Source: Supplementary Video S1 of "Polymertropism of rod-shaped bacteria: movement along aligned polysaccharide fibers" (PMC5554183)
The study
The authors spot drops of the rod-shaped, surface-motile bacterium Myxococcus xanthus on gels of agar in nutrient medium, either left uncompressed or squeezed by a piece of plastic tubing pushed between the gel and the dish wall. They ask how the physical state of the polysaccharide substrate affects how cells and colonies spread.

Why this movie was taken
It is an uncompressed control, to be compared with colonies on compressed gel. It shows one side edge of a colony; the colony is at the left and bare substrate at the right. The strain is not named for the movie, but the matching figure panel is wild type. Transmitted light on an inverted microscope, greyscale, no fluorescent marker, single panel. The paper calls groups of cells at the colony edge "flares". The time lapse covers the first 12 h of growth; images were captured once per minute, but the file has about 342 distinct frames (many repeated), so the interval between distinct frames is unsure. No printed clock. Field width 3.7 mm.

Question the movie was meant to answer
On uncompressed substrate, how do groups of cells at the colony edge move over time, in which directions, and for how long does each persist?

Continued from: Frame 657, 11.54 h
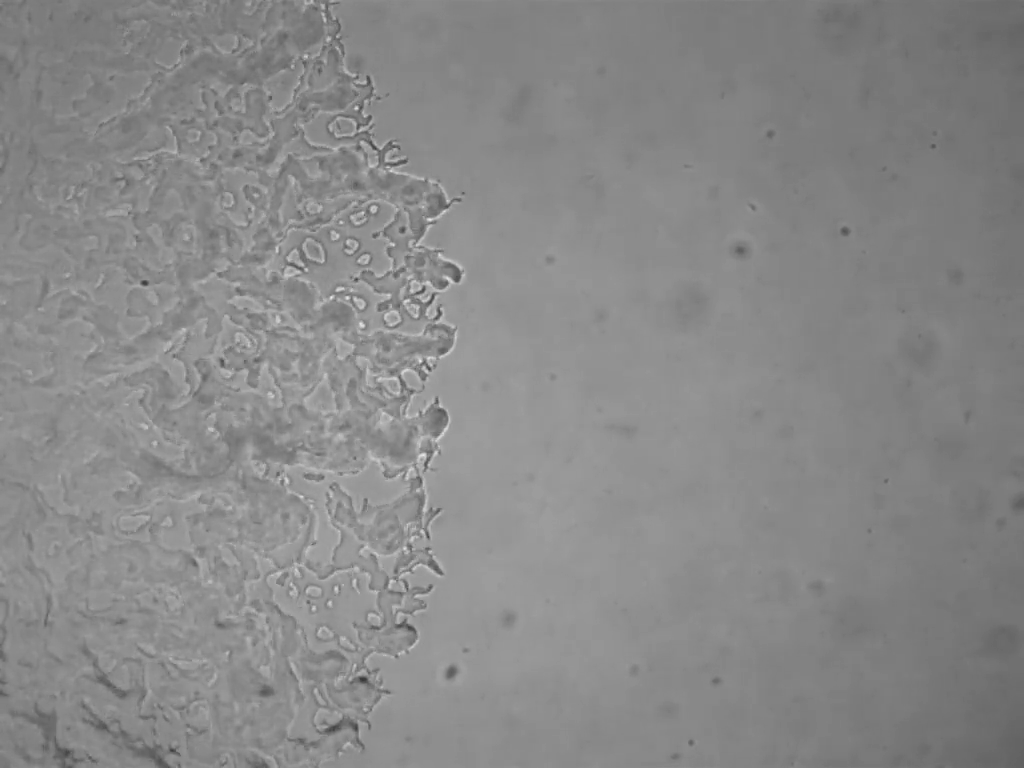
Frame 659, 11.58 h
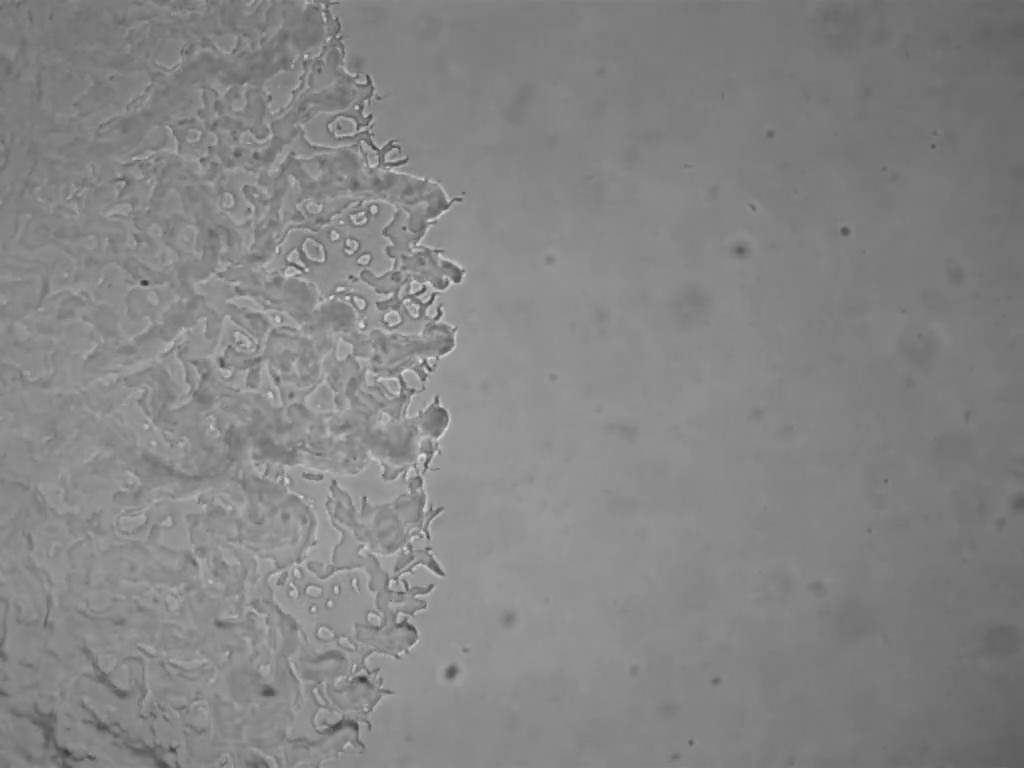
The flares gain no measurable ground in these two minutes, as expected at about 1 µm/min, but their cells keep rearranging within each group. In the upper flare, the rounded head tapers into the base of its thin stream, whose far end barely moves. Cells behind are probably funnelling toward the leaders' path, drawn by pili or following slime, but whether the main mass will follow is not yet clear. The second flare's curled head partly opens into a blunter tip, again showing how quickly a front can change shape without changing the group's heading. The third keeps its single elongated body and outward direction.

Behind the second flare, a ragged arm rounds into a smoother lobe, probably as cells draw together under cohesion or surface tension. Most bright patches near the front stay fixed, while some layer boundaries further inside shift, so the trailing layer is not uniformly static.

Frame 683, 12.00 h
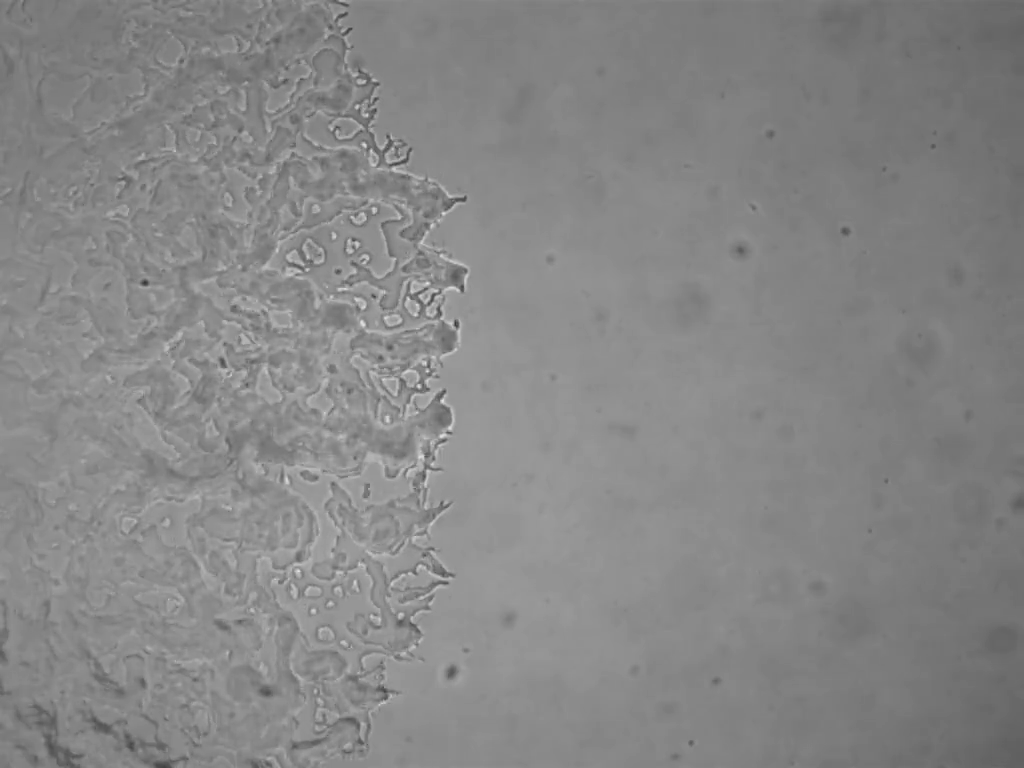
The flares end the movie still pointing outward but creeping, most gaining only about 10-25 µm in 25 min, 1 µm/min or less. The upper flare's thin stream thickens at its base while its far end hardly advances, so cells appear to be filling the leaders' path without the main head surging after them. The second flare squares off, and the mid-arc head loses its round outline as it broadens into the mass behind. The blunt lower head frays into spurs as its interior opens, probably because its piled cells disperse.

In the clear channel below the mid-arc mass, small dark specks at about 11.7-11.8 h give way to a single compact cluster. Similar clusters came and went in this space over the previous hour, so this is probably a small, transient pile, on a thin layer if cells still line the channel, rather than a group that has lost contact with the colony.

Following the two upper flares from about 9.1 h gives nearly three hours of recognisable identity and about 200 µm of travel, with tips straying little to either side, whereas many others fragmented or merged within an hour. Without imposed compression, headings are broadly outward but bend, and persistence varies widely.

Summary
*M. xanthus* cells spread by crawling in cohesive groups, which other work attributes to type IV pili, gliding, slime and frequent reversals. Small groups crossed the drying-drop margin from about 0.2 h, but these early streams hooked back, stalled and broke up by about 2.4 h. Until about 2.9 h, the cells mainly reorganised inside the colony: the deposited mesh coarsened and partly smoothed, and dense masses formed, travelled and dispersed. Sustained expansion began between about 3 and 3.9 h, when several thick-headed flares left the margin. The colony then advanced by relay: flares extended, bent, flattened, frayed or merged while neighbours took over. Advancing tips often moved at 2-3 µm/min around 4-7.5 h. The front as a whole averaged about 1.6 µm/min between 5.1 and 6.65 h, matching the 1.6 µm/min reported for wild-type swarms (PMC2230681), and slowed to about 0.8 µm/min by the end. By 12 h the visible edge had gained roughly 0.5-0.7 mm, least toward the upper edge. Behind the flares, thick masses left smooth areas that look like a thin cell layer dotted with holes. Supply of cells from behind, cohesion and wetting fluid probably shaped each flare, but the movie does not separate their contributions.

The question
Without compression, edge groups move broadly outward from the colony, but individual headings bend, hook along the edge or turn back, with no shared axis visible beyond outward. Persistence varies widely: the first streams were gone within 1-2 h, many later heads lasted from about 15 min to an hour, the leading finger held its outward heading for roughly 50 min (4.5-5.3 h), and two upper flares stayed recognisable for nearly 3 h (9.1-12 h). The pattern of bulges along the whole edge lost half its correlation with itself in about 65 min between 4.2 and 7.5 h, and in about 95 min afterwards, so flares became more persistent as the front slowed.

The movie answers this partly. The 2.39, 5.14, 10.63 and 12.00 h frames show the failed start, separate fingers and lasting flares. Merging, reshaping and drift along the edge blur lifetimes, the timing is approximate, several flares were still present at the end, and the effect of compression needs the matched movies.

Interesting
1. The front advances fairly evenly although individual flares are short-lived. Spent flares may leave slime and cells that help neighbours catch up. The evenness is clear; the cause is a guess. Test: track labelled cells between flares, and compare fresh gel with gel carrying slime trails.

2. Flare tips switch reversibly between rounded heads and points within tens of minutes (10.6-12 h). Cells may pile up behind a fluid boundary until aligned leaders break through. I am confident of the switching, less so of the mechanism. Test: image single cells and surface height while varying humidity, and compare mutants lacking pili, exopolysaccharide or gliding.

3. Rounded bright patches behind the upper flares largely keep their places from 10.6 to 12 h, several within about 15 µm, while the fronts reshape. Their edges are dark outside and bright inside, opposite to the thick heads, so I am fairly confident they are holes in a thin layer. In other work, holes in *M. xanthus* monolayers form where disrupted cell alignment drives cells away (PMC11754464); whether that holds here is a guess. Test: combine a membrane dye, a fluid tracer and height mapping with single-cell orientation.

